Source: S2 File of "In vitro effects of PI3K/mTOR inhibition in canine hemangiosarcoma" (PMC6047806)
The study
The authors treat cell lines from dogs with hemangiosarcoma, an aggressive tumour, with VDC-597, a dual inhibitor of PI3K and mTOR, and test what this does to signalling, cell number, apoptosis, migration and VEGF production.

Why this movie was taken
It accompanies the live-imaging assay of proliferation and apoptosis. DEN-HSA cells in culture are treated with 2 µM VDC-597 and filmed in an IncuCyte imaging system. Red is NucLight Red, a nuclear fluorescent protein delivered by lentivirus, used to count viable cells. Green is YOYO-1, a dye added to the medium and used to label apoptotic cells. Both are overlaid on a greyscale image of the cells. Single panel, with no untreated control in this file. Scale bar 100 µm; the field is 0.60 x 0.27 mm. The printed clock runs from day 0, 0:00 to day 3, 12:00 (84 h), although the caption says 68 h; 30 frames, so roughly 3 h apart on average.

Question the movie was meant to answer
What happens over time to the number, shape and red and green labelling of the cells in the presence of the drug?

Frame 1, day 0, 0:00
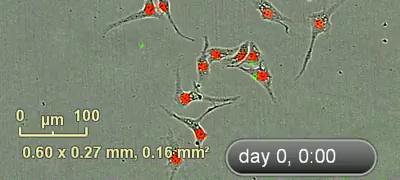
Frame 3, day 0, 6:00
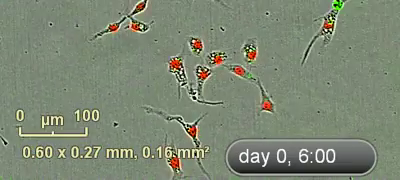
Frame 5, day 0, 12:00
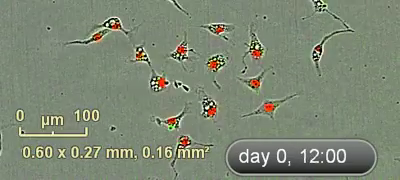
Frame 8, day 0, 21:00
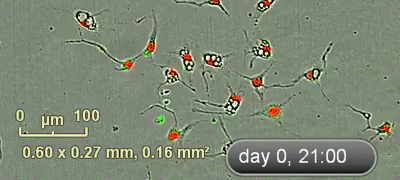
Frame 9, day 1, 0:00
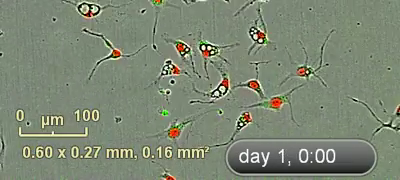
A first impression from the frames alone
One small clone appears to complete a whole cell cycle in the drug and then split in fate between death and long survival. Seen: one cluster nucleus is replaced by a close pair (frame 2). Both members can be followed as flat, vacuole-poor cells through frames 5-13, and one of them is the cell replaced by two smaller, bridged nuclei between frames 14 and 15. If both inferred divisions are right, that cell was born at 0-3 h and divided at 39-42 h, so G1, S, G2 and M took about 36-42 h under a PI3K/mTOR inhibitor. One cell of the second pair is still extended at 84 h. The long cell that collapses at frame 24 traces back to this same clone, although two low central cells may swap identity at frames 17-18, so it is either the sister or the other daughter. Inference: within one clone, cells can cycle, survive or die, so drug outcome need not be fixed by inherited state. My notes did not link the two divisions.

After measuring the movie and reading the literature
A cell born in drug divided again
In a film of dog tumour cells in a drug that blocks growth signalling, one cell that was probably born in the first three hours enlarged its nucleus and divided about 36-42 hours later, and one granddaughter was alive at the end, while the claim that a close relative died rests on weak tracking.

What cannot be tested comes first: the file has no vehicle control, no cell-cycle or pathway reporter, and frames 3 h apart. Everything below concerns one clone in one movie.

The first reader proposed that a clone completed a cell cycle in the drug and then split between death and survival. The cycle is probable; the split is only somewhat more likely than not.

At frame 1 a cell at the right of the cluster has a nucleus of 98 pixels. Three hours later two nuclei of 48 and 61 pixels lie end to end there, and at 6 h a strand joins them. My first automatic matching went against a division: a cell at the top edge could have entered and shifted the whole chain by one. That result came from a poor estimate of field movement. Specks move about 8 pixels upward, and with that shift division is the better match by 24-47 pixels. With no shift it stays undecided, so I put this step at about 85%.

The two daughters spread flat and lack their neighbours' large vacuoles. The later divider is the best match at all 12 links, with one weak link at frames 9-10. Its nucleus grows from 74 to 100 pixels, then is replaced at 39-42 h by nuclei of 45 and 40 pixels joined by a bridge. The sister's nucleus does not enlarge on the preferred track, but the tracker loses it at frames 9-10.

The interval is 36-42 h by the clock, or 29-34 h if the caption's 68 h is right. The only untreated curve, in a different line, suggests doubling near 28 h. Slowing by the drug cannot be claimed.

One second-generation daughter is followed over 14 of 14 best-match links to frame 29, extended and free of green. The long cell that rounds up at frame 24 and is bright green at frame 29 probably belongs to the clone, but its links carry margins of 3 and 11 pixels, and a neighbour is not excluded. The first reader noted only the swap at frames 17-18.

The paper reports population counts, in SB-HSA, and strong but incomplete signalling loss in DEN-HSA. I found no divisions or lineages in it. Since a quarter to a third of control signal remains near 2 uM, some division is expected. In cisplatin, 25 of 112 daughter pairs born in drug split in fate, while sisters are usually correlated. What is left is one more instance, in a new cell type and drug. It does not bear on whether fate is inherited.

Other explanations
1) First pair is a chain shift by one, with the top-edge cell (267,12) entering the cluster and no division: about 12-15%. For: it is the best match if the field shift is ignored. Against: 24-47 px worse with shifts of (0,-8) or (3,-9); the strand; the halved areas; a process still at the top edge near x270-277 in frame 2 suggests that cell left upward. 2) Second pair is a cell re-emerging from under the clock label plus the divider: about 4%. Against: nucleus halves and a bridge joins the two. 3) Divider exchanged with an unrelated cell at frames 9-10: about 5%; exchange with the sister leaves it in the clone. 4) The cell that dies is an unrelated neighbour or the vacuolated cell: about 25-30%. For: margin only 3 px at frames 16-17, sister lost by the tracker at 9-10. Against: the neighbour carries a green body and many processes and has a larger nucleus (about 61 v 37-44 px), and one-to-one matching at 9-10 prefers the sister. 5) Survival is only because the film ends at 84 h: cannot be excluded.

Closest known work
Nearest: PMC12469175 (opened, passages): tracked lineages in cisplatin; of 112 HCT116 cells that divided after drug, 35 daughter pairs both survived, 25 split, 52 both died. Same: division in drug followed by split fate. Differs: cisplatin, human line, statistics. Left as new: only the instance in canine hemangiosarcoma under a PI3K/mTOR inhibitor, n=1. PMC6299096 (opened, passages): sister division times correlate 0.73 and death times 0.64; models concordant and discordant sisters. PMC6303304 (opened, passages): correlated sisters in leukaemia cells. PMC12799522 (opened, passages): same drug and NucLight/YOYO-1 assay in canine osteosarcoma, counts. PMC3515332 (opened, passages): PI3K pathway inhibitors in canine lines including SB hemangiosarcoma, bulk. Not opened, abstract openings only: PMC9613772, single-cell Akt/ERK and division; PMC8616154, dual inhibitor gives G1 arrest in bulk. 8 searches are not exhaustive.

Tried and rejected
First tracker gave an artefactual 106-px jump (distance cap), replaced. First field-shift estimate for frames 1-2, (1,0), was wrong or uninformative and made the screen miss the first division; re-estimated, and the screen then finds both events. My earlier statement that the screen simply did not include frames 1-2 was incorrect. A possible third division at frames 20-21 was rejected: the resident nucleus does not shrink (58 to 60 px), arrival likelier. Two lower cells at frames 9-11 were already separate.

